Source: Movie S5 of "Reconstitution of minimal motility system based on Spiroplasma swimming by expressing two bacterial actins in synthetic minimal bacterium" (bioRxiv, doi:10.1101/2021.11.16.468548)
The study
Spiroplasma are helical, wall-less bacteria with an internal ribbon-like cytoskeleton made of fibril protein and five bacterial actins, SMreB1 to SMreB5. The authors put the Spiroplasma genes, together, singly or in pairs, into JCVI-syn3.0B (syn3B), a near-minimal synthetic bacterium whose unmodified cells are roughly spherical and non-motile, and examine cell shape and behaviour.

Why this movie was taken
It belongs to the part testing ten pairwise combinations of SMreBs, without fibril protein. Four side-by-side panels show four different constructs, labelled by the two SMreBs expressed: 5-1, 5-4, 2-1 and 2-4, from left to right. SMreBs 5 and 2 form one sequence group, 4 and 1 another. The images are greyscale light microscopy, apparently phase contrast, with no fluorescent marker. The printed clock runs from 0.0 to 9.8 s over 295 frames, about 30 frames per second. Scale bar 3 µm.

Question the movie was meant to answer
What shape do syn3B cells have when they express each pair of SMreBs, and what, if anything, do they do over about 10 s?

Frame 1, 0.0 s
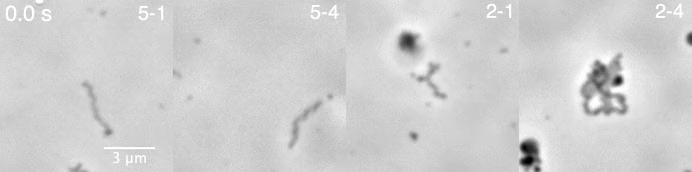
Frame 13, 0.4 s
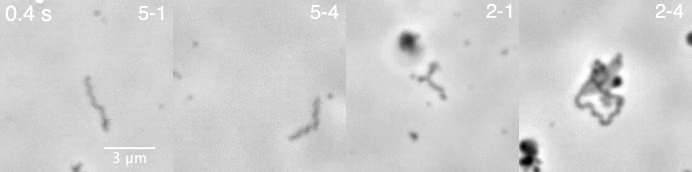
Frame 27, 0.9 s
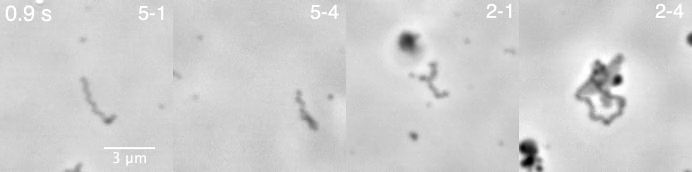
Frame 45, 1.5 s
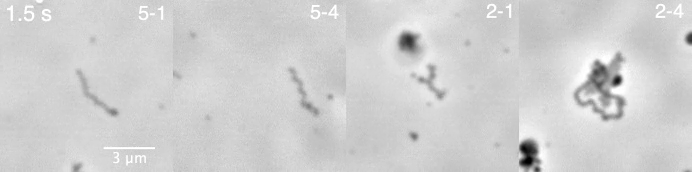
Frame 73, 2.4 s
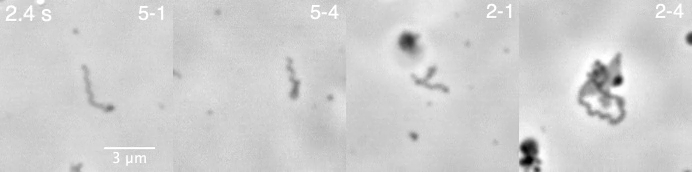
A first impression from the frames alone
A syn3B cell with only SMreB5 and SMreB4 sends kinks along its body and moves the opposite way. Seen: bends form near one end, run to the other and leave a straight zigzag filament behind (frames 110-119, 143-144, 185-187, 241-253, 269-278). The cell advances along its own axis against the bends, while stuck particles stay still and loose ones share no direction. Established: Spiroplasma swims by travelling kinks and contains fibril, and unmodified syn3B does not move. Inference: two bacterial actins from different sequence groups may form a minimal motor, with no fibril, wall or flagella. It is one cell, with no control in this movie.

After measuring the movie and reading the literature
Two bacterial actins make a synthetic cell swim
One synthetic bacterial cell given only two Spiroplasma actins sends bends from its front end to its tail and swims the other way, which is the headline result of the paper the movie comes from.

The first reader was right about what the 5-4 cell does, and the reading is the one the paper was written to report. Not tested: energy depletion, ATPase-dead proteins, handedness, or a second untagged 5-4 cell.

The pixels. I traced the centreline of this one cell and plotted curvature along the body against time. Bends appear as diagonal stripes running from the upper-left end to the other at about 6 µm/s: 11 of 12 stripes with one filter, 15 of 15 with another. In 9.8 s the cell moves 7.2 µm net. Along its own axis it gains 8-9 µm, against under 1 µm sideways, while two long-tracked stuck particles move 0.08 µm and loose ones go in mixed directions. Mean squared displacement grows nearly as time squared. Drift is excluded and diffusion very unlikely. The same tracker finds no kinks in one 4-1 helix of similar length or one SMreB2 filament.

What goes against it. Coupling of kinks to advance is loose: 1.34 against 0.68 µm/s with and without a detected kink, p = 0.03. Eight of nine kinks gave a positive gain, but three gave 0.27 µm or less. Between frames 196 and 265 the cell hardly advances. It is folded from about 71 to 104, so one-way travel is shown only for the last 6.3 s. In Movie S7, two recordings of tagged 5-4 cells bend strongly but travel about 1 µm, with most bends going the same way as that small motion. The 5-1 cell follows the rule in 7 of 7 stripes, but its overall direction index is near zero. The Movie S5 cell is therefore a good swimmer, possibly a chosen one; the paper says only that some cells swim.

The literature. The preprint's title, abstract and Fig. 3 state that SMreB5 with SMreB4 or SMreB1 gives helicity and swimming, and Fig. 3B traces this same path. Fig. 4 offers the same two-actin motor. A later paper on this construct describes kinks travelling along the body; a review says the pair restores kink propagation and swimming. Front-to-tail kinks are established for Spiroplasma itself.

What remains. I did not find kink direction counted for two-actin cells. A lasting front without the dumbbell tip would matter for how a kink chooses its starting end, but one selected cell, with two tagged recordings against it, is weak support. The finding is real and its reading supported for this cell, with mechanism untested here, and it is already in the source.

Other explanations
1) Diffusion of a flexible filament: against it, MSD nearly t squared, axial drift 0.97 µm/s with little sideways drift, one-way kinks, none in 4-1 or SMreB2. For it: the cell fluctuates and folds, and the S7 recordings gain only about 1 µm. Probability 0.03.
2) Flow or stage drift: against it, particles do not share the motion. Probability 0.01.
3) Active bending with net advance due to something other than the kinks, or to attachment to the glass: for it, the stall at f196-265, three of nine kinks giving 0.27 µm or less, p only 0.03, and S7; against it, the steady 1.5 µm/s at f96-195 while kinks run the other way. Probability 0.06.
4) Tracking artefact from swapped ends: cannot make diagonal ridges within an unbroken run, and the bends are visible by eye; it does limit polarity claims across f71-104.

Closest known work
Nearest: PMC9710875 (Kiyama 2022, Sci Adv, opened in passages), the published version of this preprint, with the same claim and movie number.
PMC13310577 (2026, opened in passages): syn3 with MreB4 plus MreB5; moving cells 'showed kink traveling along the cell body'. Same behaviour; the passages I saw count no kink directions.
PMC13310574 (2026 review, opened in passages): SMreB5 with SMreB1 or 4 reconstructs kink propagation and swimming; suggests the dumbbell and/or the asymmetric SMreB5 sheet breaks symmetry.
PMC9663586 (Lartigue 2022, opened in passages): S. citri MreB5 alone gives helices and kink-like deformation in Mycoplasma capricolum, without directed swimming.
PMC5289999 (Liu 2017, opened in passages): S. eriocheiris kinks run front to tail; 30 of 35 cells swim tip-first; reversals occur.
PMC8432965, PMC6244147: abstracts only.
Left as new: only the kink direction count and speed for one 5-4 cell, a detail.

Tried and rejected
A first control run printed nothing and was repeated with a faster background filter. The S6 4-1 direction index in its second half (0.165) is not usable because the cell goes out of focus. Direction through f71-104 was abandoned because the cell is folded. A strict one-kink-one-step rule failed: -0.09 to 1.10 µm per kink. My earlier wording that the S7 cells have 'no consistent direction' was too soft: their majority bend direction matched their small net motion, against the rule. S8 not tracked (folded shape); handedness not attempted.

